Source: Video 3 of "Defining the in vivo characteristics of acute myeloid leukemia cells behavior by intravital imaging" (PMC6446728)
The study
The authors image skull (calvarium) bone marrow of living mice to study leukemia cell behavior, before and after chemotherapy, and test what the chemokine receptor CXCR4 does in it, using its antagonist AMD3100.

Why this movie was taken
It films the same marrow areas before and after intravenous AMD3100 (4 mg/kg). Mice are Flk1-GFP recipients of MLL-AF9-driven AML. Red: AML cells; green: Flk1-GFP+ endothelial cells; blue: Cy5-dextran injected to label blood vessels. The blue channel is its first frame copied throughout, so it carries no change over time. Frames are maximum projections of 3D stacks, every 3 min, for 90 min before and 180 min after AMD3100, with title cards between sections. First part: early "seeding" disease, no chemotherapy; second part: cells remaining after chemotherapy (cytarabine plus an anthracycline). No scale given.

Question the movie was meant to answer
How do AML cells behave relative to blood vessels before and after AMD3100, without and with prior chemotherapy?

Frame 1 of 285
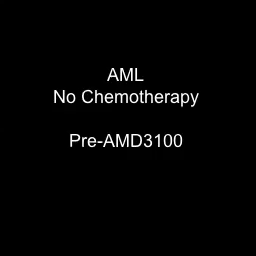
The system is the bone marrow of a living mouse's skull, where MLL-AF9-driven leukemia cells have begun to seed among thin-walled sinusoids and arterioles. Flk1-GFP marks the endothelial cells, and Cy5-dextran marks the vessel space as it was at the start of each section. Because that channel is fixed, it can map the vessels but cannot report flow or leakage.

In normal marrow, stromal cells near vessels, and to a lesser extent endothelial cells, make CXCL12. Its receptor CXCR4, on blood-forming cells and many AML cells, drives migration and strengthens integrin adhesion to VCAM-1 and matrix, which helps hold cells in the marrow. AMD3100 blocks CXCL12 binding and, in other work, releases progenitors and leukemia cells into the blood within hours. The experiment asks whether blocked AML cells move differently, approach vessels or leave, and whether survivors of chemotherapy respond the same way. At one stack every 3 min, crawling can be followed, but a cell swept away by blood would simply vanish between frames.

The opening card shows no cells; it places the coming section in untreated disease with CXCR4 not yet blocked. The 90 min that follow are the baseline for each cell's own motility.

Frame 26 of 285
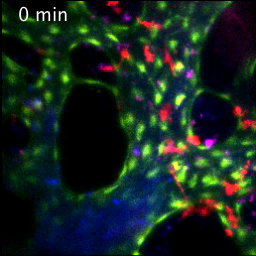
At the start of the untreated baseline, AML cells are scattered as single cells and small clusters through a dense sinusoidal network, as expected for early seeding. Flk1-GFP endothelium forms thin walls around dark pockets, with brighter patches that are probably endothelial nuclei and the thicker cell bodies around them. Dextran fills the broad sinusoids between these pockets, so the pockets are extravascular: probably unlabelled blood-forming tissue, bone or fat.

Many AML cells lie along pocket walls or over sinusoids, where CXCL12 and VCAM-1 could help hold them, but the projection flattens depth and cannot separate cells inside a vessel from those above or below it. Several are elongated or irregular, and a thin process runs to the wall of the lowest pocket, which suggests crawling or stretching that one time point cannot prove. Spots carrying both AML and dextran signal may be phagocytes that took up dextran, or chance overlap.

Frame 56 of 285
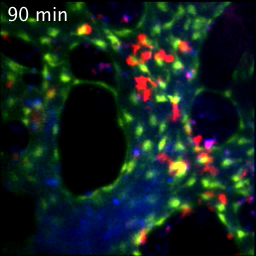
With CXCR4 still unblocked, the AML cells are highly motile, so being held in the marrow does not mean being anchored in place. Over 90 min nearly every AML cell changes position or shape while the endothelial walls stay largely put, which rules out tissue drift as the cause. The thin process noted at the start is gone within 15 min, and at 45 min a cell stretches along the rim of the large pocket, as expected for amoeboid crawling by actin-driven protrusion and contraction.

Between the pockets, a loose cluster gathers by 30 min, then spreads and shifts, with a compact group beside it by 75 min. That is too fast for division alone; cells probably crawled in, though arrival from blood or another depth is possible. AML cells leave the right-hand pocket's far edge but show no general retreat from vessels. The spot with both signals beside that pocket barely moves, which favours a resident phagocyte over a crawling leukemia cell.

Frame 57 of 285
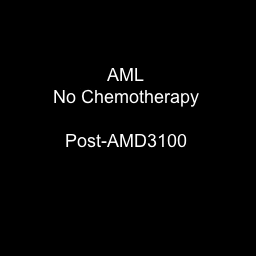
Between these two sections the mouse received intravenous AMD3100. The card shows no cells, so it records a change of condition and not yet a response. The drug is a small molecule that occupies CXCR4's ligand pocket. Once it reaches marrow through the sinusoids, probably within minutes, it should stop CXCL12 from signalling through Gαi to the actin machinery and integrins. In mice its effect on progenitors usually peaks within a few hours, so 180 min should cover much of it.

The baseline ended with AML cells clustered between the pockets and others along their walls. If CXCL12 guides their crawling, they should slow or lose direction; if it mainly retains them, clusters should thin as cells enter blood. If integrins, other chemokines or intrinsic motility dominate, little may change. Because cells already moved and regrouped without the drug, only a shift beyond that turnover would point to CXCR4, and the movie's sections list no vehicle-only control.

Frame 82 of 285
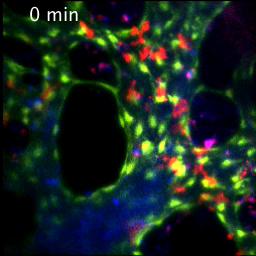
At the start of the post-drug recording, AML cells still populate the marrow, so CXCR4 blockade has not caused an immediate wholesale exit. The label gives 0 min but not the delay since injection, so AMD3100 may only just be reaching its receptors. Clusters fill the tissue between the upper pockets, and other cells lie along the lower rim of the right-hand pocket and toward the lowest one. Close contact with Flk1-GFP endothelium remains, perhaps because integrin bonds outlast the loss of CXCL12 signalling.

Several AML cells are irregular or elongated, consistent with retained ability to crawl, although a still cannot show speed; the straight edges of one central cell probably come from movement during scanning. The endothelial walls keep the pocket layout, giving a fixed reference for motion. The large pocket is empty of signal, so probably bone or fat, whereas smaller ones hold specks with AML and dextran signal, probably phagocytes in blood-forming tissue.

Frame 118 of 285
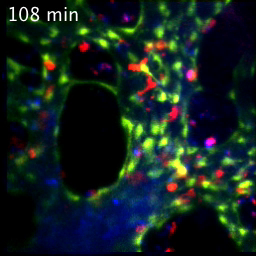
Over the first 108 min after AMD3100, more AML cells come to lie over open vessel space, as expected if cells released from CXCR4 retention enter sinusoids. The broad dextran-filled sheet beside the lowest pocket is almost clear from 12 to 36 min. From 39 min it carries AML signal in every stack, faint at first and often from two or three cells after an hour; at baseline only a third to a half of stacks had any. Two rounded cells appear against the pocket's rim at 66 min and stay nearby for several stacks, so they are adhering or crawling rather than being swept past. The projection hides depth, so they could also lie above or below the vessel.

The AML cells keep crawling, so their motility does not appear to depend on continuous CXCR4 signalling, assuming the drug reached its receptors. At 51 min one stretches toward the large pocket, and cells line its wall until about 72 min, then move on. Elongated cells appear within the lowest pocket's outline by 90 min, so traffic is not only into vessels. The dense upper cluster falls to about a quarter of its starting area by 72 min, then partly refills by 108 min, so lasting local exit is unproven.

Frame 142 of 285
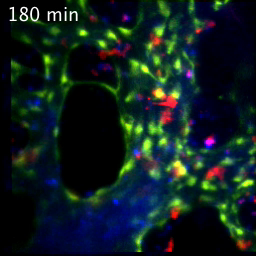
Three hours into the post-drug recording, AML cells persist over open vessel space while the rest of the marrow thins, which fits mobilization more than earlier local turnover did. The dextran-filled sheet beside the lowest pocket carries AML cells in nearly every stack. From 135 to 147 min one moves out of the endothelium-rich tissue onto that sheet with a thin rear process trailing, then reaches the pocket's wall; from 162 to 177 min a rounded cell shifts slowly across it. The trailing process and slow pace suggest crawling on endothelium, although depth is flattened. Across the field AML area drops by nearly half from the start of this recording, to about a third below baseline, without a matching loss of endothelial signal.

The cells that remain still crawl, so if CXCR4 is blocked they probably use integrins, other chemoattractants or intrinsic actomyosin activity. Bright, elongated cells extend and contract inside the lowest pocket, reaching its rim by 138 min and again by 177 min, but no crossing is resolved. Other AML cells collect from 132 min beside a pair of endothelial cell bodies and stay in that area for about 48 min. Two compact spots at the right-hand pocket's edge keep AML-channel signal in place, supporting resident phagocytes.

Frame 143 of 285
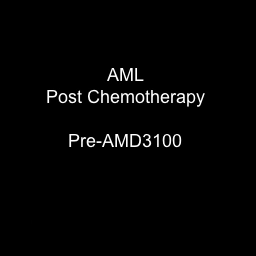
The system now under study is marrow after chemotherapy, holding the AML cells that survived it, with CXCR4 not yet blocked. The card shows no cells, so it marks a new condition and probably a different animal and field, not a continuation of the cells just followed.

Cytarabine stalls DNA synthesis in S phase and anthracyclines poison topoisomerase II, so both kill cycling cells best. Survivors may have been cycling slowly, pumping out drug, repairing DNA well or sheltered by stromal contact. In other work, DNA-damaging treatment can raise marrow CXCL12 and injure sinusoids, changing both the retention signal and the vessel walls.

If survivors depend on CXCR4-supported niches, they should stay near particular vessels and later disperse under AMD3100. If they crawl widely before the drug, fixed shelter becomes less likely. Their own 90 min baseline is therefore the proper comparison, since cell density and vessel layout may differ from the untreated field.

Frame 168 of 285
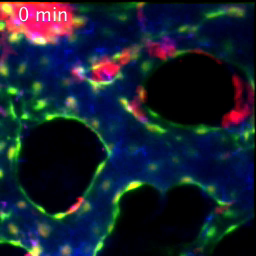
After chemotherapy and before AMD3100, the surviving AML cells sit in a few perivascular groups. Dextran-filled vessel space forms broad, continuous sheets around smooth, rounded pockets lined by thin Flk1-GFP endothelium. In other work chemotherapy dilates sinusoids and empties marrow of blood-forming cells, often letting fat replace them. These pockets could be fat or bone, but without this field's pre-chemotherapy image, the treatment's effect is a guess.

AML cells fill one small endothelium-bounded pocket and form a large, bright mass in the upper marrow, perhaps local survival or regrowth. Around the oval pocket, several curve between its wall and dark centre, and one lies flattened on the neighbouring pocket's wall, as expected of extravascular cells squeezed beneath endothelium. That contact could provide CXCL12 or VCAM-1, but may simply reflect the little space left. Many small spots share GFP and AML-channel signal, so they are probably endothelial cell bodies with spectral overlap rather than AML cells. Motility cannot yet be judged.

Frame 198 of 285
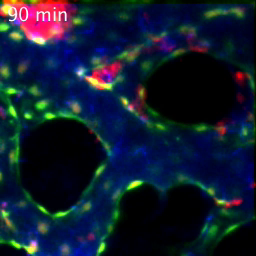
With CXCR4 still unblocked, chemotherapy survivors show three behaviours: some groups hold their place, others crawl along vessel walls, and single cells already cross open vessel space. Around the oval pocket, AML cells stretch along its far wall by 15 min, shift upward by 30 min, then thin to a few separate cells by 90 min. The stable endothelium makes this cell movement, probably actomyosin-driven crawling beneath the wall. The cell flattened on the neighbouring pocket is gone by 15 min.

The group in the small endothelium-bounded pocket persists. The large mass also persists, but its bright area falls by nearly a fifth, so some loss or dimming precedes the drug.

A rounded AML cell beside the oval pocket's lower wall at 45 min is probably the one over dextran-filled space at 48 min and near the lower pocket at 51 min. Another passes the small pocket's tip at 66 min, reaches the neighbouring pocket's corner by 75 min and the lower pocket by 78 min. Steps of two to four cell diameters per 3 min, probably roughly 10 µm/min, exceed the mean of just over 1 µm/min for untreated AML cells in other work (PMC7336645). Rolling or brief carriage by blood is therefore likelier than crawling. A fixed niche for every survivor looks unlikely, and cells over vessels after the drug could not by themselves prove mobilization.

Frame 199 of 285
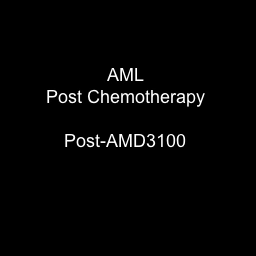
The surviving AML cells have now been given AMD3100, so any hold that CXCR4 has on them should be released, but this card shows no cells and records only the change of condition. The dextran-filled sinusoids are broad and lie against most groups, so the drug probably reaches these cells quickly. In other work chemotherapy can raise both marrow CXCL12 and CXCR4 on AML cells. That would make survivors either more dependent on the pathway or harder to block at the same dose.

The baseline sets up an internal comparison. If CXCR4 holds the persistent groups together, the large upper mass and the cells in the small endothelium-bounded pocket should loosen or shrink faster than before. Slow shrinkage of the mass alone would not count, because its bright area had already fallen by nearly a fifth without the drug. The crawling cells around the oval pocket are a weaker test, since they were already thinning, and single cells over vessel space would need to become more frequent or behave differently from those already crossing it. If the groups persist, integrin adhesion, crowding or physical confinement would be likelier explanations.

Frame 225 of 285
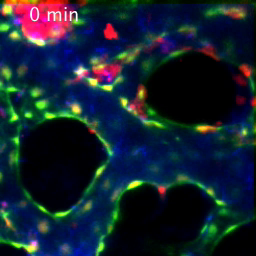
At the start of the post-drug recording, both persistent survivor groups are still in place, so AMD3100 has not released them at once. The large upper mass and the cells in the small endothelium-bounded pocket remain dense. The delay since injection is not given, so CXCR4 may be only partly blocked, and integrin adhesion or crowding could outlast the lost signal.

Around the oval pocket, AML cells stretch along its upper wall, sit rounded at its far end and pack into the wedge beside its near wall. Since only a few separate cells were left there late in the baseline, the earlier thinning was probably turnover rather than a steady loss. Other survivors touch the neighbouring pocket's wall and the cleft of the lower pocket, so vessel contact continues.

One isolated AML cell overlies dextran-filled space away from any wall. It could be briefly lodged in a sinusoid, but the projection hides its depth, so it is not evidence of mobilization.

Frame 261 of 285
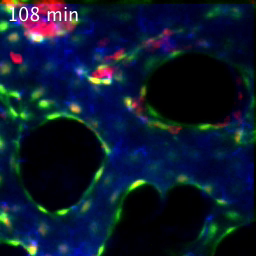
Up to 108 min after AMD3100, the persistent survivor groups hold together, so continuous CXCR4 signalling is probably not all that retains them, if the drug blocks it fully. The cells in the small endothelium-bounded pocket stay dense, and the large mass persists while its bright area slowly falls, as it was already doing before the drug (a dip around 15 min also dims the endothelium, so it is optical). Integrin adhesion, crowding or confinement remain likelier holds. AML cells also persist in the wedge beside the oval pocket and reshape along the strand above it.

Looser cells turn over. The cell in the lower pocket's cleft is gone by 18 min, and those on the oval pocket's upper wall and far end thin out, though a few line its lower far corner at 108 min.

Single AML cells keep crossing dextran-filled space, in about two fifths of stacks compared with about a third at baseline, which is too close to call a drug effect. One slides along the lower pocket's upper wall from 18 to 27 min. Another arrives from the upper marrow at 81 min, touches the small pocket's tip by 87 min, stretches at 90 min and works along its upper edge until 105 min. That cell is engaging the vessel wall and crawling, not leaving the pocket.

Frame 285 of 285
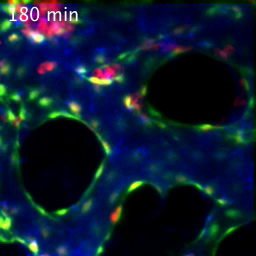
Late in the post-AMD3100 recording, AML cells detach from vessel and pocket walls into open vessel space, the clearest candidates for mobilization in this field. One AML cell crosses from the upper marrow to round up on the neighbouring pocket's wall at 126 min, and none is distinct there from 129 to 135 min. At 138 min thin AML signal lies in that wall; by 144 min a cell bulges toward the vessel, at 150 min it pulls away with a thin rear process still tethered, and at 153 min it is round and free. It could have crossed the endothelium, or be the earlier arrival letting go; depth hides which. It then probably reaches the small pocket's underside by 159 min.

A second cell emerges at the small pocket's tip at 150 min, rounds up, and moves into the open area by 165 min, where it lingers to 180 min. Mostly moving less than half its diameter per 3 min, it is adhering or crawling, not carried by flow. Another lies on the lower pocket's wall.

The small-pocket group stays dense and the large mass persists, though still shrinking slowly, so adhesion, crowding or confinement probably holds them without CXCR4, if the drug blocks it fully. Cells remain in the wedge, while the oval pocket's far-end cells brighten, then thin. Most survivors have not visibly left.

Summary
Leukemia cells in marrow move between tissue and sinusoids, held partly by CXCL12–CXCR4 and integrins in other work. In untreated early disease, AML cells were scattered among stable Flk1-GFP walls. Over the 90 min baseline nearly all moved or changed shape; a loose cluster gathered by 30 min, with a compact group beside it by 75 min. After AMD3100 they kept crawling, probably by actomyosin contraction. From 39 min AML signal lay over the dextran-filled sheet beside the lowest pocket in almost every stack, against a third to a half of stacks before, and total AML area fell by nearly half by 180 min.

After chemotherapy, survivors formed a large mass, a group in a small endothelium-bounded pocket, and looser cells around the oval pocket. Before the drug the groups persisted, the mass already shrinking slowly, while looser cells thinned and single cells crossed vessel space. Both groups were still present 180 min into the post-AMD3100 recording. From 138 to 153 min one AML cell stretched off a vessel wall, tethered by a thin rear process, and came free in the vessel space; a second left the small pocket's tip and lingered in the open.

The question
The movie answers this partly. Without chemotherapy, AML cells crawl and change vessel contacts before AMD3100 (frames 26–56) and still do afterwards, with more of them over open vessel space and fewer in the field (frames 82–142). That fits the study's title for this video, that AMD3100 promotes intravasation, but no crossing is resolved there. After chemotherapy, mobile cells surround persistent perivascular groups (frames 168–198); those groups remain after the drug (frames 225–285). Single cells over vessels appear in about half the stacks afterwards and a third before, and one long-lived cell makes up much of the difference. AMD3100 therefore caused no wholesale exit, and mobilization is better supported in the untreated field. One field per condition, no vehicle-only control, flattened depth and frozen dextran prevent a firm drug effect or a fair comparison between conditions.

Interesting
First, the dense survivor groups stayed while nearby cells moved. They could be sheltered by adhesion, confinement or local regrowth. I am fairly sure they persisted, but unsure why, and individual cells may have exchanged. Photoconverting single cells, adding VCAM-1 or VLA-4 blockade, and labelling S phase would separate these.

Second, cells over vessels moved in two ways after chemotherapy. Before the drug, two covered two to four cell diameters per 3 min, as if rolling or briefly carried; late after it, one stayed in the same area for about half an hour. Mobilized cells might adhere and crawl inside sinusoids before leaving, or the slow cell could lie outside the vessel. Confidence is high that both speeds occurred, low that the drug caused the difference; full 3D stacks with live dextran, faster imaging and blood counts against vehicle would test it.

Third, in the untreated field, compact spots beside the right-hand pocket carried AML-channel and dextran signal and barely moved. They may be macrophages holding AML debris, or autofluorescent cells. Confidence is moderate that they are not crawling AML cells, but low on identity. F4/80 or CD169 labelling, spectral unmixing and leukemia-free controls would tell.

